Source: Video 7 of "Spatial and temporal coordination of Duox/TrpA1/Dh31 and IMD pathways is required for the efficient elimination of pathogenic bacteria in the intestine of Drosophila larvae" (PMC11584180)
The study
The authors feed third-instar (L3) Drosophila melanogaster larvae food containing GFP-producing bacteria, follow the bacteria through the body wall of the living animal, and test which host genes affect where the bacteria go and what becomes of them.

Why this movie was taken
It tests the peptide hormone Dh31, made by enteroendocrine cells of the gut. It shows one L3 Dh31 mutant larva (the text gives the allele as Dh31 KG09001, homozygous viable) fed for 1 h with yeast mixed with Erwinia carotovora carotovora 15 (Ecc), an opportunistic Gram-negative bacterium, then moved without food to a glass slide in a wet chamber. Green is the GFP channel, for the bacteria; no other marker is named. Single panel, whole larva, macroscope, one image every 5 min; the printed clock runs from 0 to 9 h 55 min. There is no scale bar, and which end is anterior is not stated for this movie.

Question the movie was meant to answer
In a larva lacking normal Dh31, where in the gut is the bacterial fluorescence, and how do it and the larva change over about 10 h?

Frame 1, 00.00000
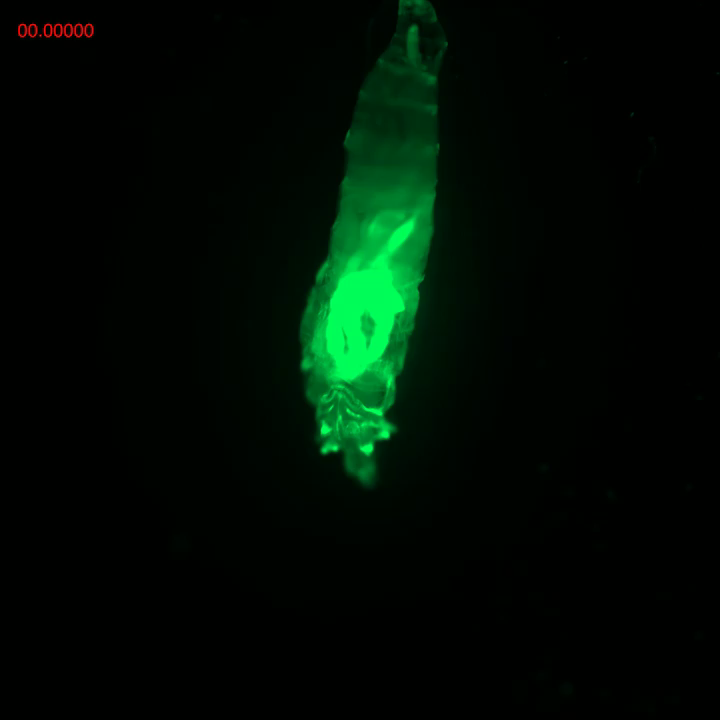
The system is a larval gut handling a bacterial meal. Food passes from the foregut into the long, coiled midgut, then through the hindgut to the anus. Midgut enterocytes digest the meal and secrete antimicrobial peptides, the peritrophic matrix keeps bacteria off the epithelium, and visceral muscle moves the contents. Enteroendocrine cells sense the lumen and release peptides such as Dh31, which in other work stimulates visceral muscle contraction. This mutant therefore tests whether Dh31 affects where ingested Ecc are held, passed on or killed. GFP reports bacteria but not directly their viability, and no wild-type larva is shown here for comparison.

After 1 h of feeding, the gut already holds a large bacterial load, concentrated in thick, looped segments in one half of the body. That half is probably posterior: its end carries a ring of pointed papillae and a central projection, likely the spiracles, whereas the opposite end tapers and contains a rod-like structure resembling the pharynx. The bacteria would then lie mostly in the posterior midgut, with a smaller filled segment just ahead and little signal further forward. Saturation hides density differences within the mass. The fainter body glow and bright papillae are probably scattered light and cuticle autofluorescence, so they are not evidence of bacteria outside the gut.

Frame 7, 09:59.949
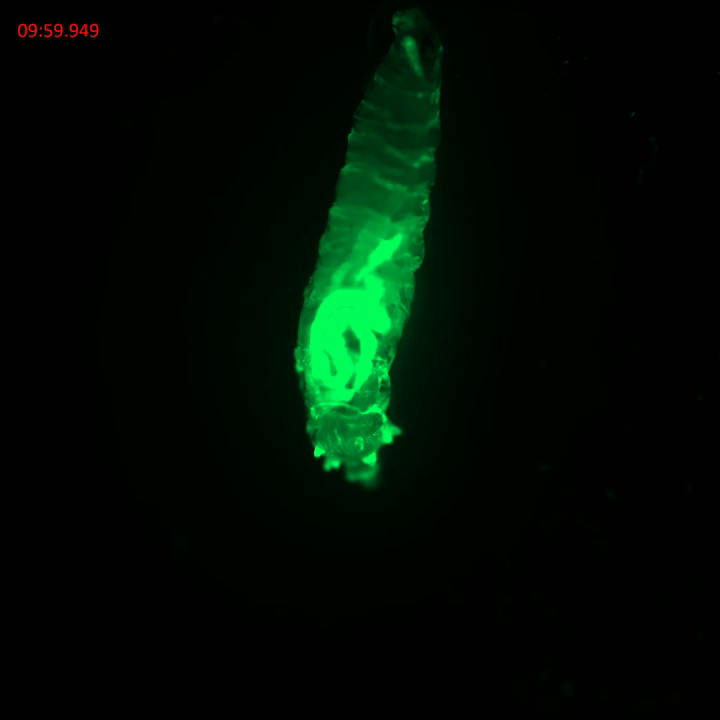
The larva is alive and moving, and its bacterial load stays in the same probable posterior midgut loops. Read as minutes and seconds, the clock gives about 10 min, two imaging intervals, not 10 h. Body-wall muscle has reshaped the two ends in opposite ways: the tapered head end has drawn back with its segments folded more deeply, while the hind segments, telescoped at 0 h with their cuticle crumpled around the spiracles, have relaxed into a longer, smoother tail. The gut hangs freely in the haemolymph, so this probably let the filled loops slide back toward the spiracles, by about 4% of body length, and turned them.

The loops now look more separate, and the segment just ahead of them is broader and more clearly continuous with the mass. Visceral muscle moving the contents could contribute, but a change in posture or viewing angle explains much of this. I see no bacterial column advancing toward the anus and no expelled material. Ten minutes is too short to call this retention caused by loss of Dh31, and saturation would hide modest killing or growth of Ecc.

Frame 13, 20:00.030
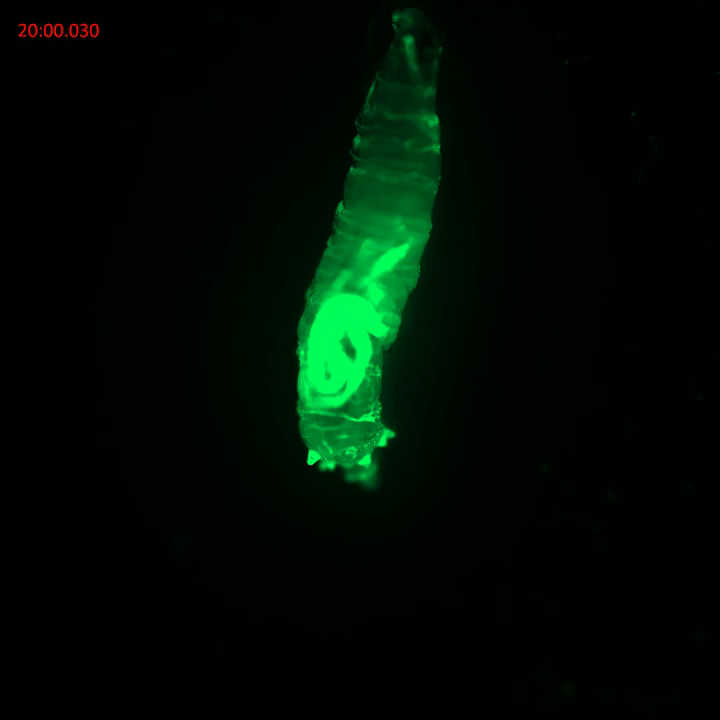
The mutant larva still holds its Ecc load in the same probable posterior midgut loops at 20 min, while body-wall muscle keeps reshaping the animal. The head end stays put, but the trunk now bends sharply beside the coil, and the hindmost segments are smoother and rounder. The coil has been repacked by this bend, by the gut's own visceral muscle, or both: its central gap is smaller, and a curved outer limb now stands apart from the inner hairpin near the spiracles.

The segment just ahead is slimmer, and its link to the mass is fainter and more broken, partly reversing the broadening noted at 10 min. Visceral muscle may have squeezed some bacteria backward into the coil, but a link turned deeper into the body would look the same. Such reversibility favours local shuffling or posture over steady transit. No bacterial column extends toward the anus, and with the coil still saturated, Ecc killing or growth cannot be judged.

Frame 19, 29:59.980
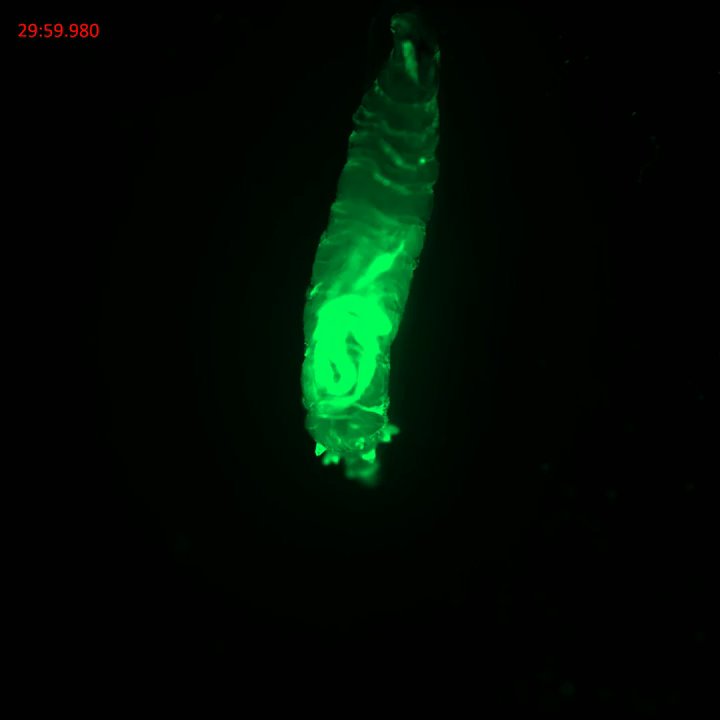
The larva's body-wall muscles have relaxed the sharp trunk bend beside the bacteria-filled gut and now fold the front segments more deeply, while the Ecc load stays in the same coil. As the trunk straightened, the gut lobe that bulged at the bend was drawn back in line. The hairpin's central slit lengthened, and the wider gap beside it became partly crossed by a faint strand. Because these changes accompany the unbending, they support posture as a major cause of the repacking reported at 20 min. Visceral muscle may add to it, but the 10 min step cannot show individual contractions.

The filled segment just ahead persists as a tapered spindle, but the small bright patch between it and the coil has blurred. That link may have turned deeper or lost some bacteria to neighbouring gut. No signal advances toward the anus or head, so net transit is undetectable over 30 min. That fits retention, but without a control it cannot be assigned to loss of Dh31.

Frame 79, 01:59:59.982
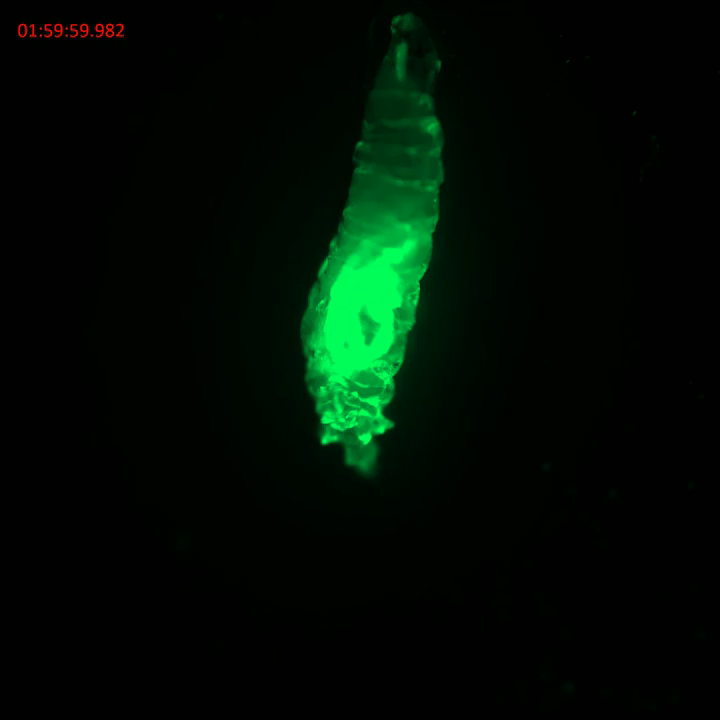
The mutant larva still holds Ecc in the same probable posterior midgut coil at 2 h, while body-wall muscle repeatedly telescopes its hind segments. At 55 min, 1 h 5 min, 1 h 30 min and now, the tail shortens, its cuticle crumples into bright folds and the coil is carried forward by roughly a twentieth of body length; at 1 h 15 to 1 h 25 min and 1 h 40 to 1 h 50 min the tail relaxes and the coil slides back. These swings are therefore posture, not backward transit.

The hairpin, still resolved at 1 h 25 min, has nearly closed: only small pits of its slit remain at 1 h 40 and 1 h 50 min, and one pit beside the wider central gap at 2 h. Because the hind segments are relaxed at 1 h 40 min, their contraction alone does not explain this. The brightest area was about 15% larger at 1 h 50 min than over 10 to 45 min, but only slightly larger at 2 h, so any strengthening is modest. Ecc growth, more GFP per cell, denser packing by visceral muscle or a gut lying closer to the body wall could each contribute; saturation prevents choosing among them. No bacterial column reaches the anus and the signal has not dimmed, so neither emptying nor substantial loss of GFP is evident.

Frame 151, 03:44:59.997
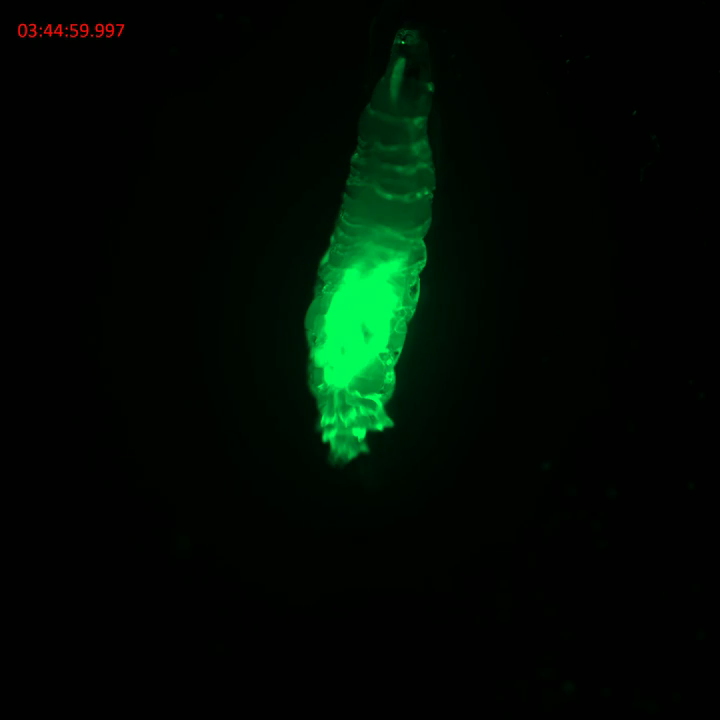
The gut still retains its bright Ecc load in the same probable posterior midgut coil at 3 h 45 min. The coil looks more compact than at 2 h: its central gap is smaller, and the filled segment just ahead, a distinct spindle at 2 h, is now a short, blurred extension of the mass. The change is not steady, because thin slits between limbs were visible at 3 h 10 min and the gap was wide again at 3 h 30 min, 15 min before this. Visceral muscle packing the contents, or loops turning as the trunk bends, would reverse like this; steady bacterial growth alone would not. The brightest area matches that at 2 h.

If the position is right, this load lies beyond the acid-secreting copper cell region, yet remains strongly fluorescent. In other work, larvae with this allele mix acidified and non-acidified food in that region (PMC2933646), so these Ecc may have met a weaker acid barrier. Survival or growth would fit, but stable GFP can outlast killing. The larva still moves, folding its tail and drawing back its head, and the dimmer tissue between coil and anus shows no bacterial column.

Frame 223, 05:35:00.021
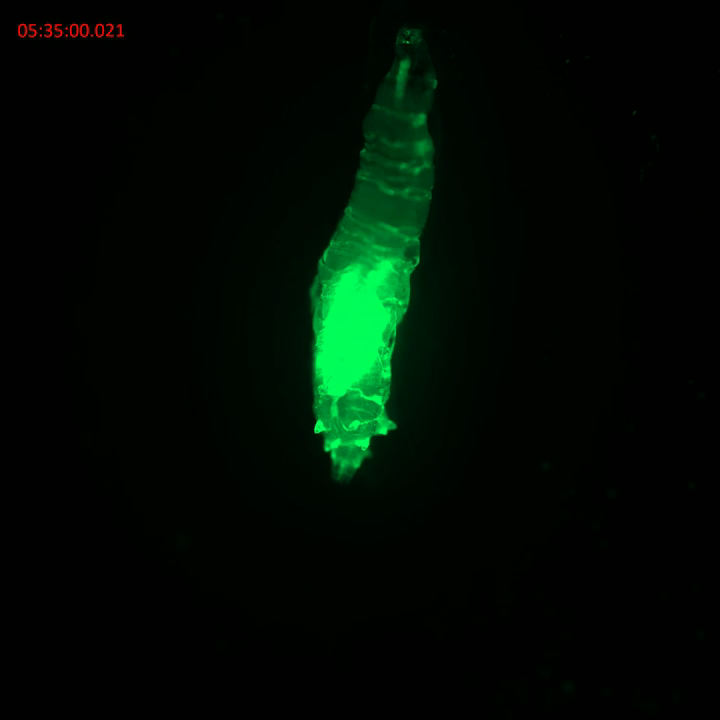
The mutant gut still keeps its Ecc load in the same probable posterior midgut coil at 5 h 35 min, and the coil now shines as one solid mass. Its central gap, narrow at 3 h 45 min, closed briefly at 4 h 15 min, reopened at 4 h 25 min, was a faint trace at 5 h and is lost from about 5 h 10 min onward. The brief closure and reopening show that posture or gut movement can hide the gap, so its later loss is weak evidence for growth. The brightest area is no larger than at 3 h 45 min. More GFP, tighter packing of the loops or scatter from overlapping loops could each fill the gap; saturation cannot separate them, but a large loss of GFP is unlikely.

The larva's hind segments have relaxed and lengthened. Head, front and hind segments still shift between 5 h and 5 h 15 min, then movement drops sharply: over the last 20 min the head and tail nearly hold their pose while the trunk still bends slightly. The animal is alive but much less active, whether from infection, fasting or rest. No bacterial column reaches the anus, which extends the apparent retention without tying it to Dh31 loss.

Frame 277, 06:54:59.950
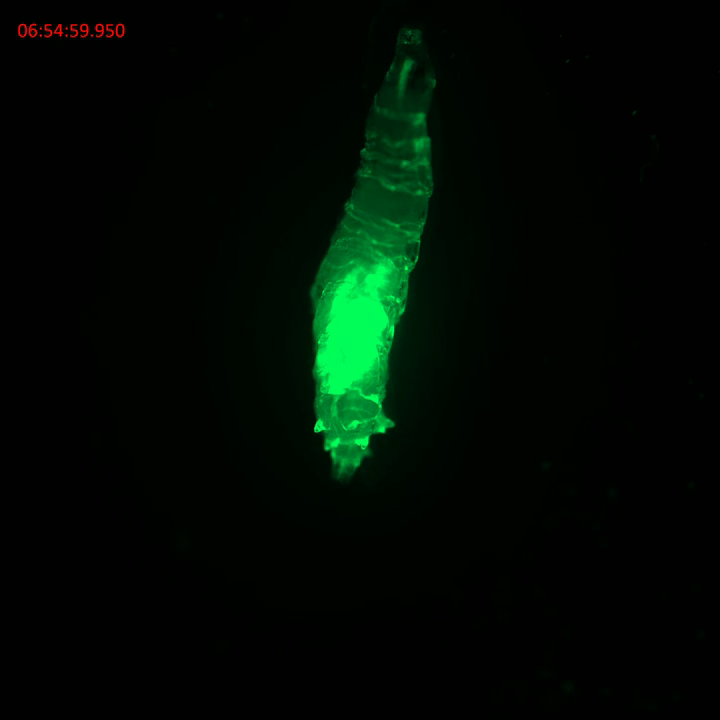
The larva has now almost stopped moving, and its bacterial load is still in the probable posterior midgut. The trunk still bent up to about 5 h 55 min and shifted slightly until 6 h 20 min; from then to 6 h 55 min even the middle trunk holds one pose, with head, pharynx and tail folds barely changed. The trunk beside the coil has narrowed by about 5% since 5 h 35 min and its flank has wrinkled. Body-wall muscle is therefore doing little, and the slow slackening suggests lost fluid pressure. The animal is probably moribund or dead, which makes rest, considered earlier, less likely; infection, fasting or drying could be responsible.

The Ecc signal is now declining: the brightest area, steady until about 6 h, has shrunk by roughly a fifth since 5 h 35 min, beginning as movement stopped. The front of the mass has broken into dimmer patches, and its saturated core is narrower with faint mottling. Some GFP loss through bacterial death, acidity or bleaching is possible, but so is settling of the gut away from the body wall. No bacterial column extends toward the anus, so emptying does not explain the dimming.

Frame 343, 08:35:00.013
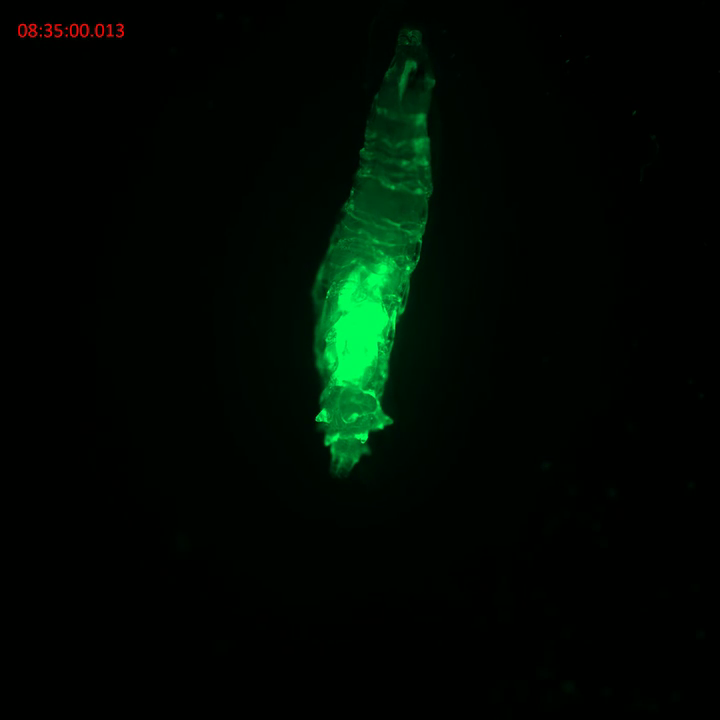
The larva now appears dead, and its bacteria-filled gut is shrinking in place. Head, pharynx and front segments hold the same pose throughout, while the trunk beside the coil wrinkles and narrows a further 7% or so, without the reversals that body-wall muscle produced earlier. The tail segments have shortened slightly, which fits lost haemolymph pressure or drying better than a contraction.

The Ecc load remains in the probable posterior midgut, but its brightest area has fallen by about a third since 6 h 55 min, leaving dimmer, patchy tissue along both flanks. Fine dark lines have sharpened within it, so the solid mass at 5 h 35 min was probably saturation hiding folds rather than fused loops. Fading GFP, collapse of the gut wall or bleaching could contribute; none proves bacterial killing.

The front trunk and head have kept nearly the same glow while the gut lost so much of its bright area; only the strip next to the gut is slightly dimmer. Most of that distant glow is therefore probably tissue or cuticle autofluorescence rather than scattered gut light. Its steadiness also argues against a falling lamp, and it shows no bacteria filling the body cavity. With no column toward the anus, the load stays retained, but after death this no longer tests peristalsis.

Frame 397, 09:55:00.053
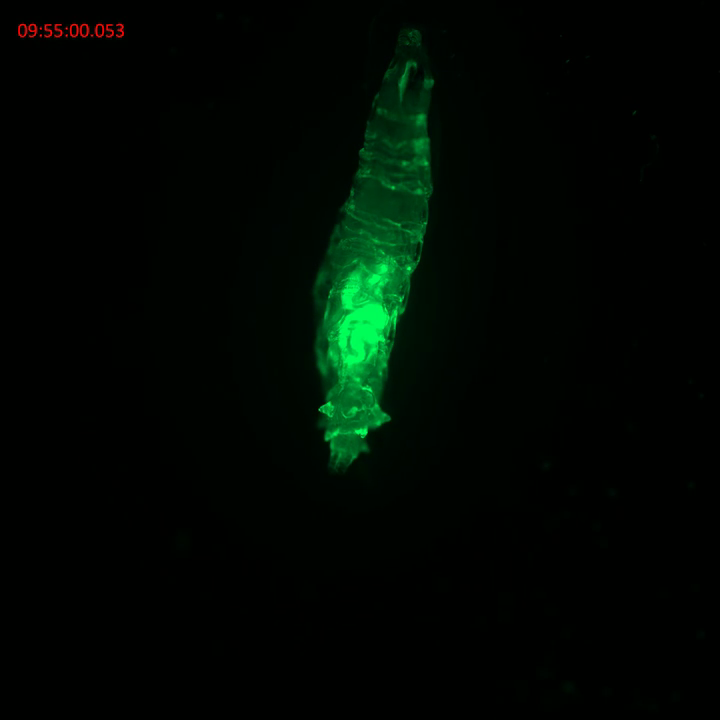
The dead larva keeps drying or collapsing around its gut while the Ecc signal fades in place. Head and pharynx stay fixed, and the tail creeps slightly forward without reversal; the trunk beside the coil is now about a sixth narrower than at 5 h 35 min. By 9 h 20 min dark curved lines separate the gut loops, and by 9 h 55 min the limb nearest the tail has faded most. The loops' return supports the view that the 5 h 35 min mass was not fused gut.

The brightest area has halved since 8 h 35 min and is about a quarter of its 5 h 35 min value. The strip of trunk next to the gut dims by about an eighth, the far front trunk less, so scattered gut light adds mainly close to the gut. Dying Ecc, GFP loss in a failing, acidifying or oxygen-poor gut, bleaching or sinking of the loops could each contribute. No column reaches the anus, so I see no evacuation.

Earlier notes stressed retention, but the more telling point is that the load already lay in the probable posterior midgut at the start. In the study's film of a control larva, Ecc instead sat in a band in the front part of the gut and vanished there by about 2.5 h. Dh31 probably helps hold bacteria at that forward site, where they are cleared. This animal's death fits lethal infection. Comparison larvae kept up to 10 or 12 h on slides did not shrink late like this, which makes drying alone less likely without excluding it.

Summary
The larval midgut receives a bacterial meal, secretes antimicrobial factors and moves its contents with visceral muscle. Dh31-making enteroendocrine cells sit at a valve-like junction between the anterior and acid midgut, and larvae with this allele show greatly reduced peristalsis there (PMC2933646). In this mutant, GFP-producing Ecc already filled the probable posterior midgut at 0 h, with a smaller filled segment just ahead. Body-wall muscle bent and telescoped the larva for hours (55 min, 1 h 30 min, 2 h), shifting and reversibly repacking the loops without visibly driving bacteria toward head or anus.

The loops looked more merged by 2 h and formed one saturated mass at 5 h 35 min, but the gap between them closed and reopened on the way (4 h 15 to 4 h 25 min) and the brightest area was nearly level from about 2 h to 6 h. Tighter packing, loops closer to the body wall or some growth could each contribute. Movement fell sharply after 5 h 15 min and ended near 6 h, leaving smooth drift, so the larva was probably dead or moribund soon after. The bright area then fell by about a fifth by 6 h 55 min and three quarters by 9 h 55 min, when separate loops reappeared in a wrinkled trunk about a sixth narrower.

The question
The movie answers where and when. Fluorescence stays in one gut region in the half of the body nearest the probable spiracles (0 h, 20 min, 3 h 45 min), probably posterior midgut, though no landmark is labelled. It persists to about 6 h, then fades in place (6 h 55 min, 9 h 55 min) without a column reaching the anus. The larva stops moving near 6 h and collapses.

The study's other films help with why. A control larva held Ecc in a band in the front part of the gut, where it vanished by about 2.5 h; a TrpA1 mutant, like this one, had Ecc far back from the start and kept it about 10 h. The position therefore fits loss of a forward block needing TrpA1 and Dh31, and the persistence fits Ecc having escaped clearance there. Death cannot be assigned to infection from one animal, nor is the feeding hour shown. In adults the same allele also prolongs bacterial persistence, but through lost expulsion of bacteria (PMC6138423).

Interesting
1. The bacterial signal fades only as movement stops. Host death could deprive Ecc of oxygen or acidify the gut, reducing GFP; bleaching, drying or sinking loops could also dim it. Head glow stays level, so the lamp did not fall, though GFP could still bleach. The order is fairly sure, the cause unknown. Plating gut bacteria before and after death, with a pH-insensitive reporter and fewer exposures, would test this.

2. Hours of vigorous body-wall contraction did not visibly empty the gut. General gut paralysis is unlikely: loss of Dh31 signalling cells spares motility outside the junction (PMC2933646), and the study films contraction waves in dissected Dh31 mutant guts. A control larva fed Lp also kept its load far back for hours, so late retention may simply reflect no new food or a closed hindgut entrance, not Dh31 loss. Confidence is moderate, since dim signal could be missed. Inert dye in fasted and refed mutant and control larvae would separate these.

3. The larva probably loses movement regionally: from 5 h 15 min the tail was nearly still, and the head changed little, while the trunk still bent until about 5 h 55 min. The tail then crept smoothly outward and back, suggesting relaxation followed by fluid loss. Confidence is low from one animal. Touch responses, muscle calcium imaging and uninfected fasting controls would test this.

